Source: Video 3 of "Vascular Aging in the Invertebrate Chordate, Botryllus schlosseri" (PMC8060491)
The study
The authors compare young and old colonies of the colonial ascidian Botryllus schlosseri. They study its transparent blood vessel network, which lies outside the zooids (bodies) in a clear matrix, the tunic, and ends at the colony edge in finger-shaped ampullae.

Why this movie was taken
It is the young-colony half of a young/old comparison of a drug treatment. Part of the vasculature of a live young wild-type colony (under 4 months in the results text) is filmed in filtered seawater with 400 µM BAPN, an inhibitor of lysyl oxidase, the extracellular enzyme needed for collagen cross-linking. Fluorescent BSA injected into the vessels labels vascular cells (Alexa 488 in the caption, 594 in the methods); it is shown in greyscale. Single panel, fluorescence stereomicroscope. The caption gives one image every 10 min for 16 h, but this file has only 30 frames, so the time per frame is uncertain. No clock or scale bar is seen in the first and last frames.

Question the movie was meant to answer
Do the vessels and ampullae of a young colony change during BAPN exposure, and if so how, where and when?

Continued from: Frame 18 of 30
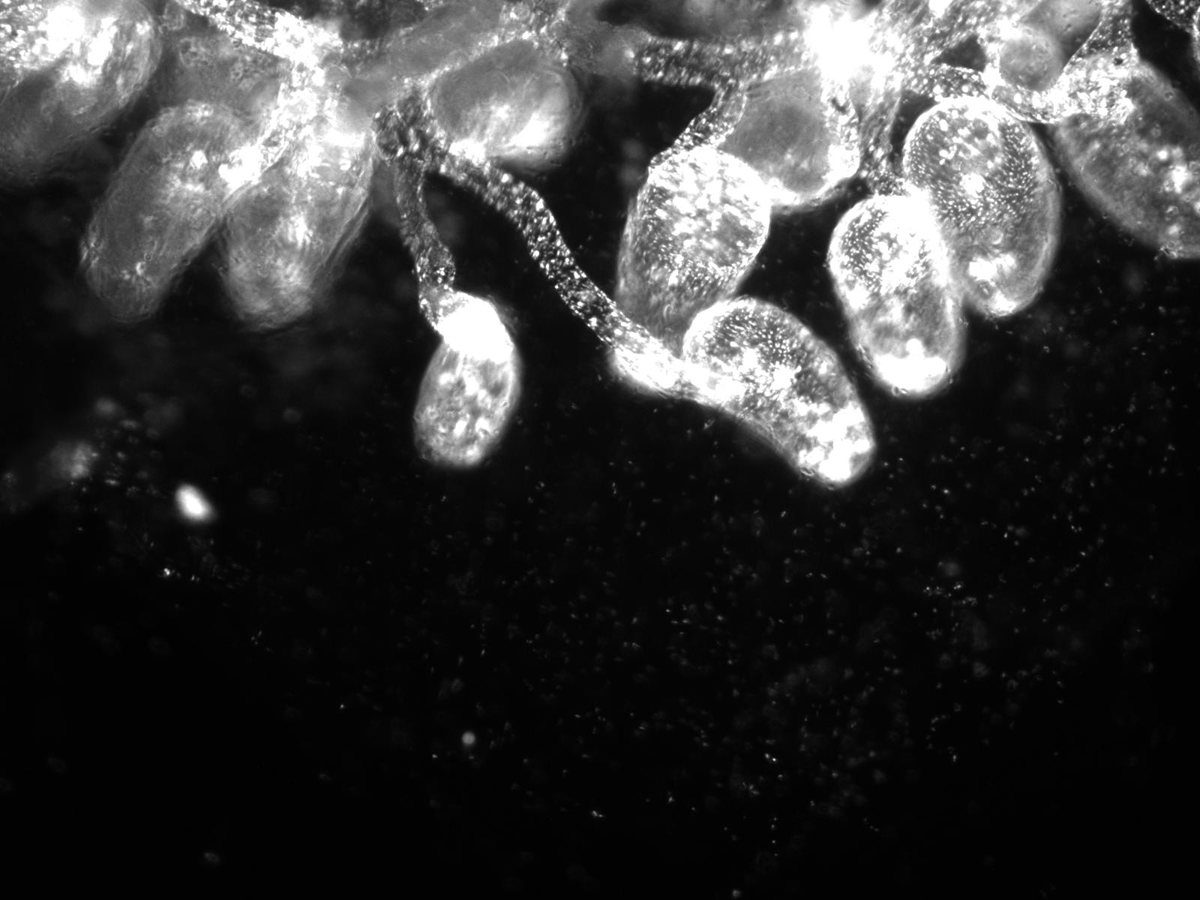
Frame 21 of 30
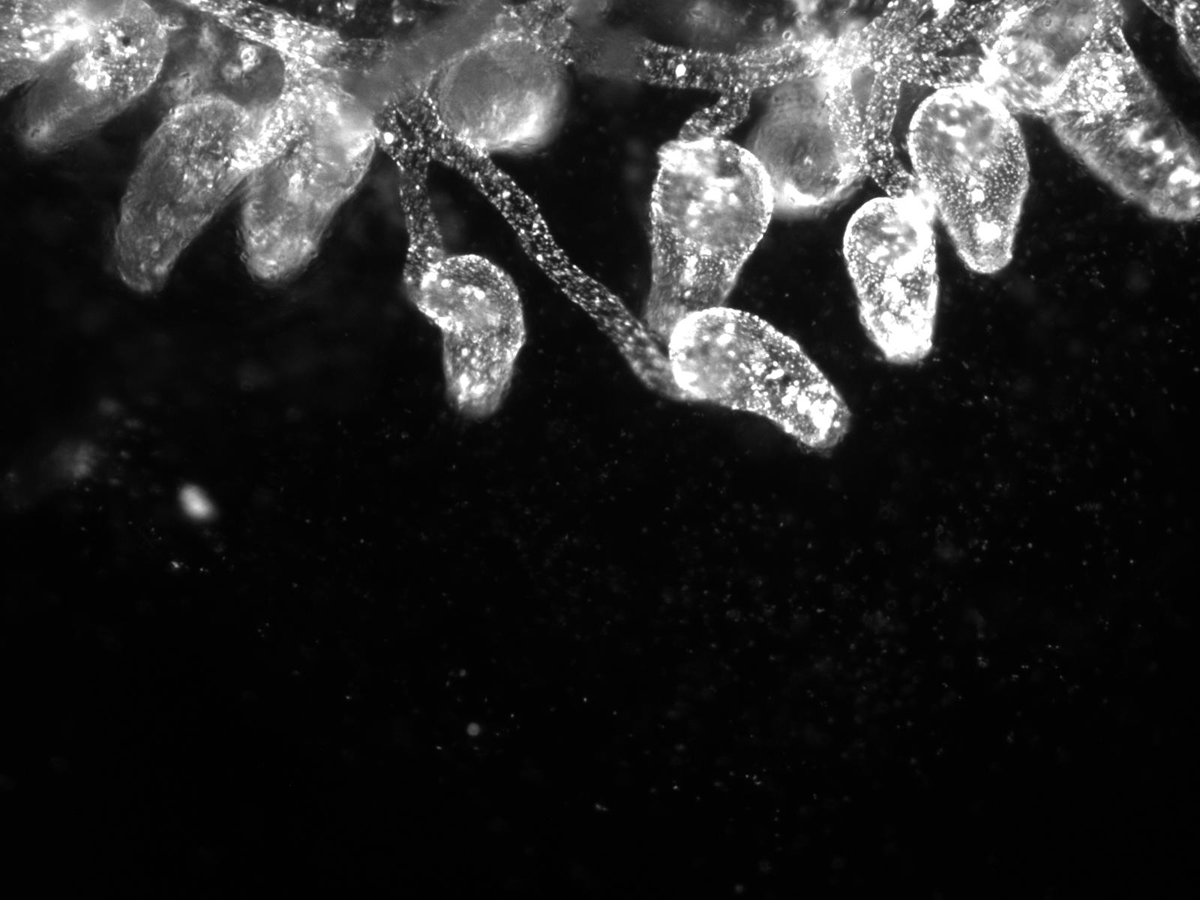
The ampullae shrink again, and this time they constrict most at their tips, so several become pear-shaped with the stalk-side half still rounded. In the pair sharing a branch, one sac loses about a third of its width and a fifth of its length. Their bases and the outside specks barely move, so ampullar shortening now drives most of the tip withdrawal. A uniform fall in blood pressure would not obviously favour the tips; local contraction, or cell loss there, is more likely.

The sac that emptied alone in frame 18 refills first, mainly at its stalk-side half, as its packed contents spread out. Its outlet was therefore not permanently blocked. Its tip then narrows with the rest, while its stalk shortens and its base bends.

The longest stalk straightens and slims rather than clearly shortening, and bright material leaves its outer end. Wall puncta crowd at the narrowed tips, although brightness and focus vary. No rupture or cell extrusion is visible.

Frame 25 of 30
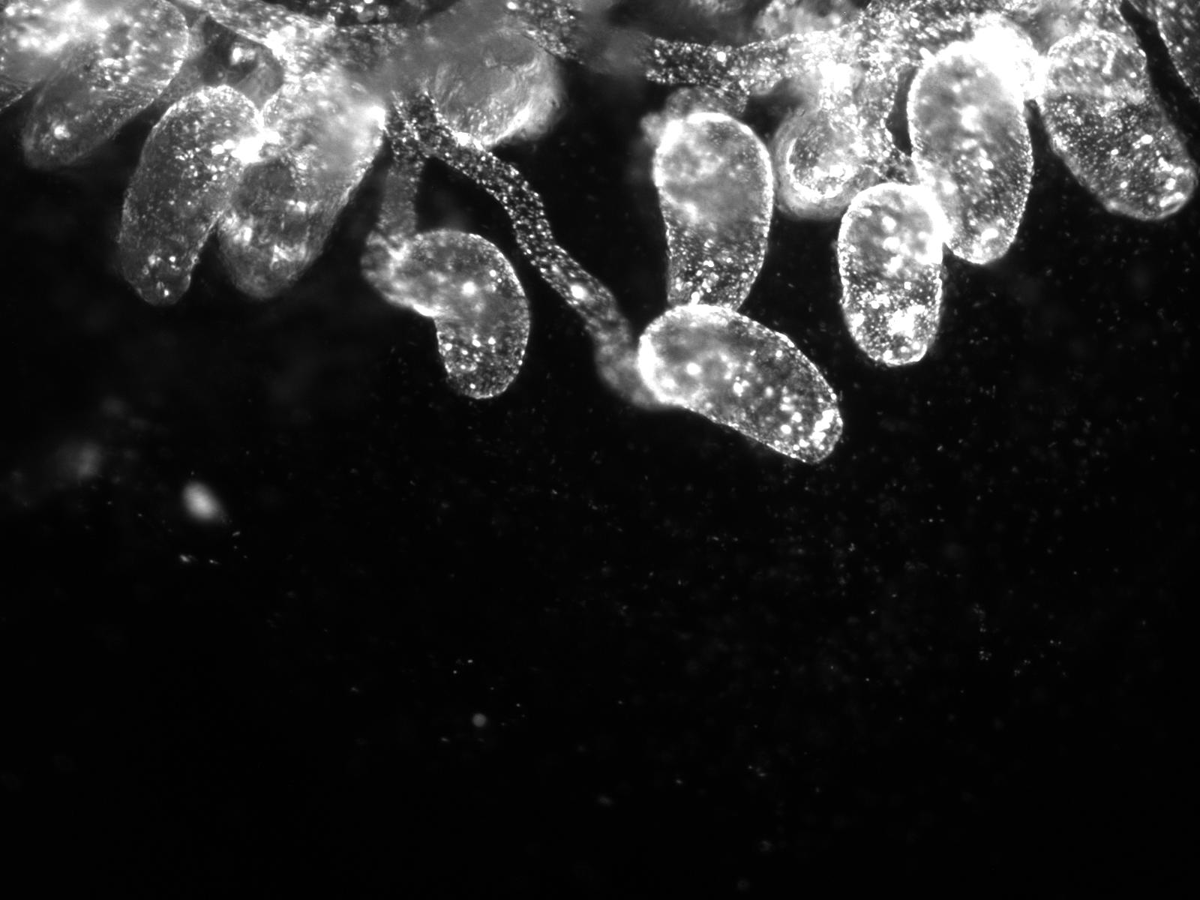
The ampullae refill and their constricted tips reopen, so the tip narrowing at frame 21 was largely reversible contraction, which weakens the cell-loss explanation I kept open there. The sac on the longest stalk first stays pinched, then widens, slims slightly and widens again, while the bright contents packed in its tip spread back along the lumen. Most neighbours also end fuller, with blunter tips, and wall puncta space out as the epithelium stretches.

The bases still move toward the zooids, while several tips stay nearly in place beyond the small drift of outside specks. The longest stalk spans about 7% less distance but becomes kinked, without clearly widening at its outer end. Slack like this suggests the vessel is partly being compressed, perhaps by the swelling sac or the surrounding tunic; active shortening alone should pull it straight. Drift of the specks is uneven, mostly greater farther out than beside the debris near the colony edge, so the tunic itself may be shortening.

One deeper ampulla beside the hub shrinks as the others fill, though focus changes there. The stalks look continuous, with no rupture or cell extrusion visible.

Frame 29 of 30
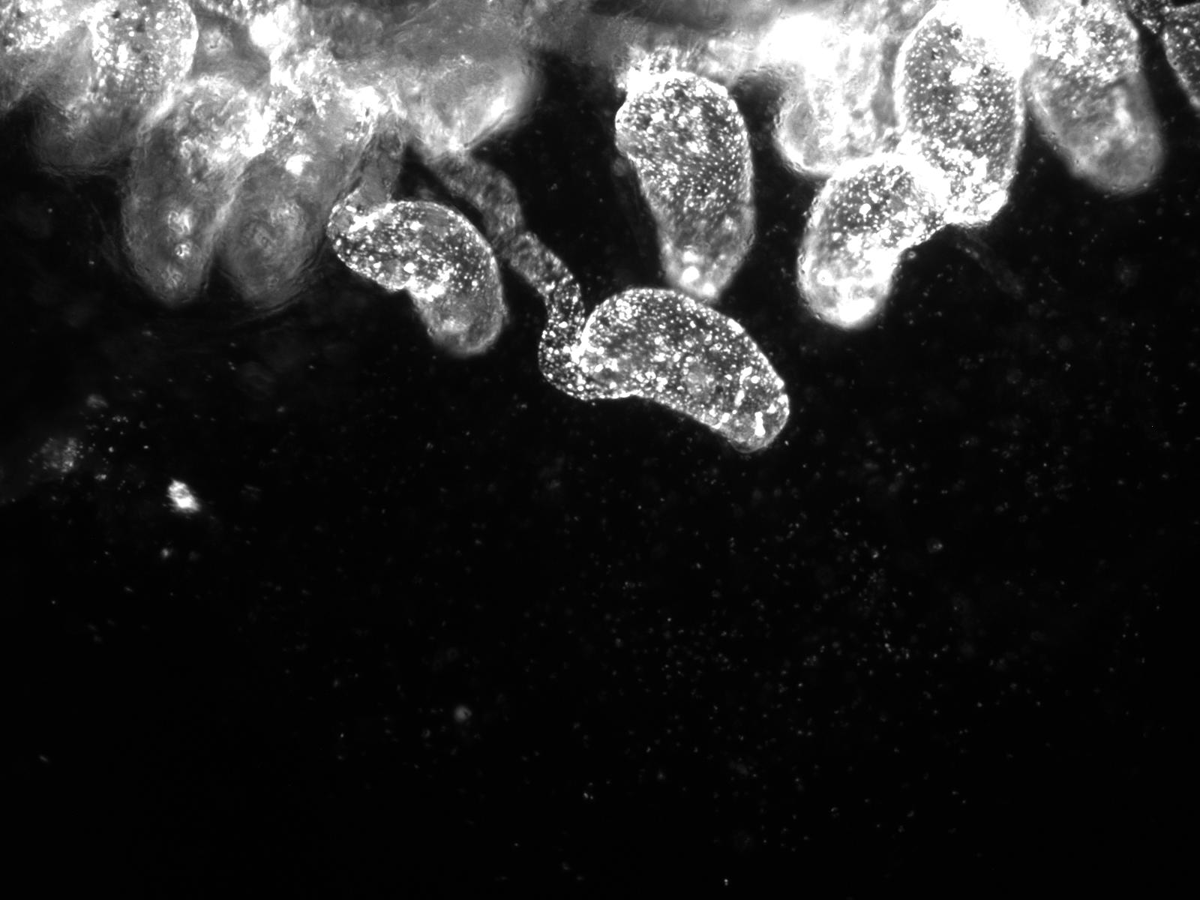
The young network keeps retracting while its epithelium stays continuous. Allowing for drift of the outside specks, most in-focus ampullae move farther inward, including the sac on the slender stalk and the pair sharing a branch. The two deeper ampullae beyond the slender stalk show no clear withdrawal, so the response is uneven.

The longest stalk now folds into a hook where it enters its sac, and several sacs bend. This strengthens the frame 25 idea that slack vessel is compressed as the network draws in. Fine curved creases also show in the tunic around the deeper ampullar tips, as if it is being gathered up, though the focus change may only have revealed them.

Pumping persists: the sac just beyond the hub lengthens by over a tenth as its base draws in while its tip holds, widening only slightly, then its tip tapers around packed contents, consistent with local contraction.

A focus change now reveals wall puncta spread across several sacs and around the hook, with no rupture visible. BAPN exposure thus accompanies lasting shortening and folding beneath reversible pumping. Weakened collagen anchorage and cell loss remain plausible causes, but without an untreated colony neither can be confirmed here.

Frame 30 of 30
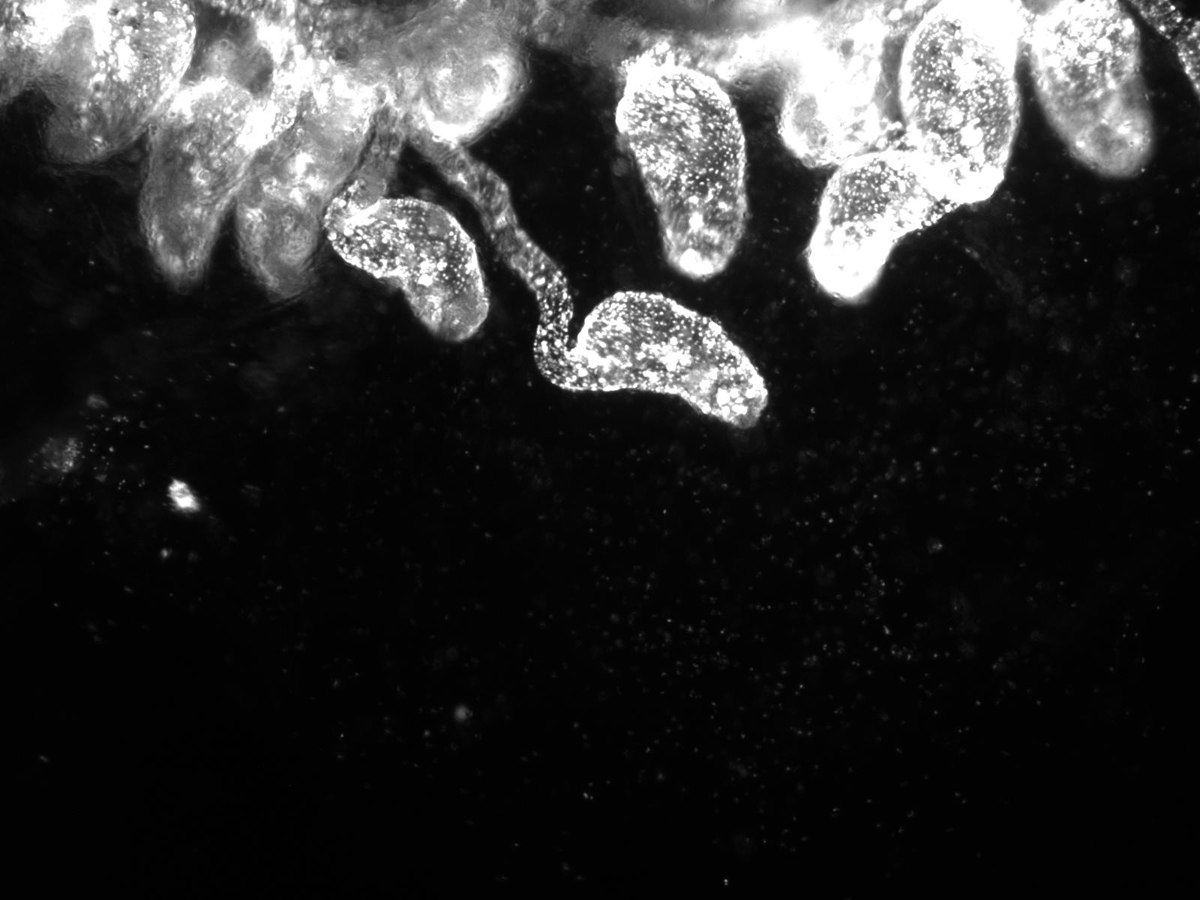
The ampullae end the movie in another shared deflation, so part of this last withdrawal is probably reversible pumping. Outside specks stay still and the bases shift only slightly, yet nearly every sac slims or shortens. The sac just beyond the hub loses several percent of its length and separates from its neighbour, while the pair sharing a branch draws in most. The deeper ampullae beyond the slender stalk also slim and withdraw, so the unevenness I noted at frame 29 partly reflected where each sac was in its pumping cycle.

Bright contents pack more densely into several tips as the sacs empty. Plasma may drain while labelled blood cells stay trapped there, although overall brightening could exaggerate this.

The longest stalk keeps its hook while its sac deflates, so swelling of that sac is not needed to maintain the fold. By the end, the young network is clearly retracted but still continuous and able to change volume, with no visible rupture. BAPN's specific contribution cannot be separated without an untreated colony.

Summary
*Botryllus* vessels are single-layered epithelial tubes with the basal side facing the blood (PMC3988187). Heart-driven blood fills their blind ampullae, which contract and return it. At frame 1 the ampullae were distended on long stalks. Retraction was visible by frame 5, and by frame 8 stalks were shortening more than ampullae. Allowing for drift of outside specks, two well-tracked tips made nearly half of their withdrawal by frame 10 and 70–80% by frame 16, then moved at half that rate or less. Several stalks nearly disappeared into the hub region, while the longest folded into a hook by frame 29.

Ampullae also changed volume reversibly: slim at frames 10, 16 and 30, fuller at 14, 17 and 25, tip-constricted at 21. If the 30 frames span 16 h evenly, they are about 33 min apart. In other *Botryllus* colonies, filmed as old zooids were being resorbed, ampullae pulsated in synchrony about every 90 s (PMC9720745), so these are snapshots of pumping, and its rhythm is unresolved. The epithelium stayed continuous, with no visible rupture.

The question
Yes, the vessels and ampullae change, and the movie shows this clearly. Retraction began by frame 5, stayed fast through frame 16, and was evident across the colony edge by then. The in-focus outer ampullae moved farthest; the hub and branch points followed less. Stalks shortened most, while ampullae remained recognisable sacs that could still refill (frames 14 and 25). Frames 1, 10, 16 and 30 show this best.

The cause is only partly addressed. Weakened collagen anchorage fits, as does loss of vascular cells, but neither is visible. The matching old-colony BAPN movie shows most outer tips moving only about one vessel width, against roughly ten here, though some of its ampullae also shrink. That fits a stronger response in the young colony, but it is one colony of each age. No untreated colony was filmed over hours, so BAPN's specific effect cannot be separated.

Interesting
1. Retraction slows after roughly frame 16. Remaining older, crosslinked matrix, crowding at the hub, or adaptation by the cells could limit it. I am fairly sure of the slowing, not the cause. Washing out BAPN at different times, with collagen imaging and untreated controls, would test reversibility.

2. The longest stalk shortens without obvious lasting thinning, then buckles. Its wall must lose cells, or its cells must become smaller or more crowded. Buckling suggests compression by surrounding tissue or tunic; uneven inward drift of outside specks and curved tunic creases by frame 29 fit a tunic that is being gathered up. I am confident of the fold and moderately confident of compression. Labelled nuclei and cell borders, plus a cell-death marker, would separate these options; laser-cutting the adjacent tunic would test compression.

3. Tips constrict locally (frame 21) and later reopen (frame 25), and one sac empties alone (frame 18). Ampullae may therefore control contraction individually despite sharing blood. I am moderately sure. Second-scale imaging with an actomyosin reporter or myosin inhibitor, alongside heartbeat recording, would test this.

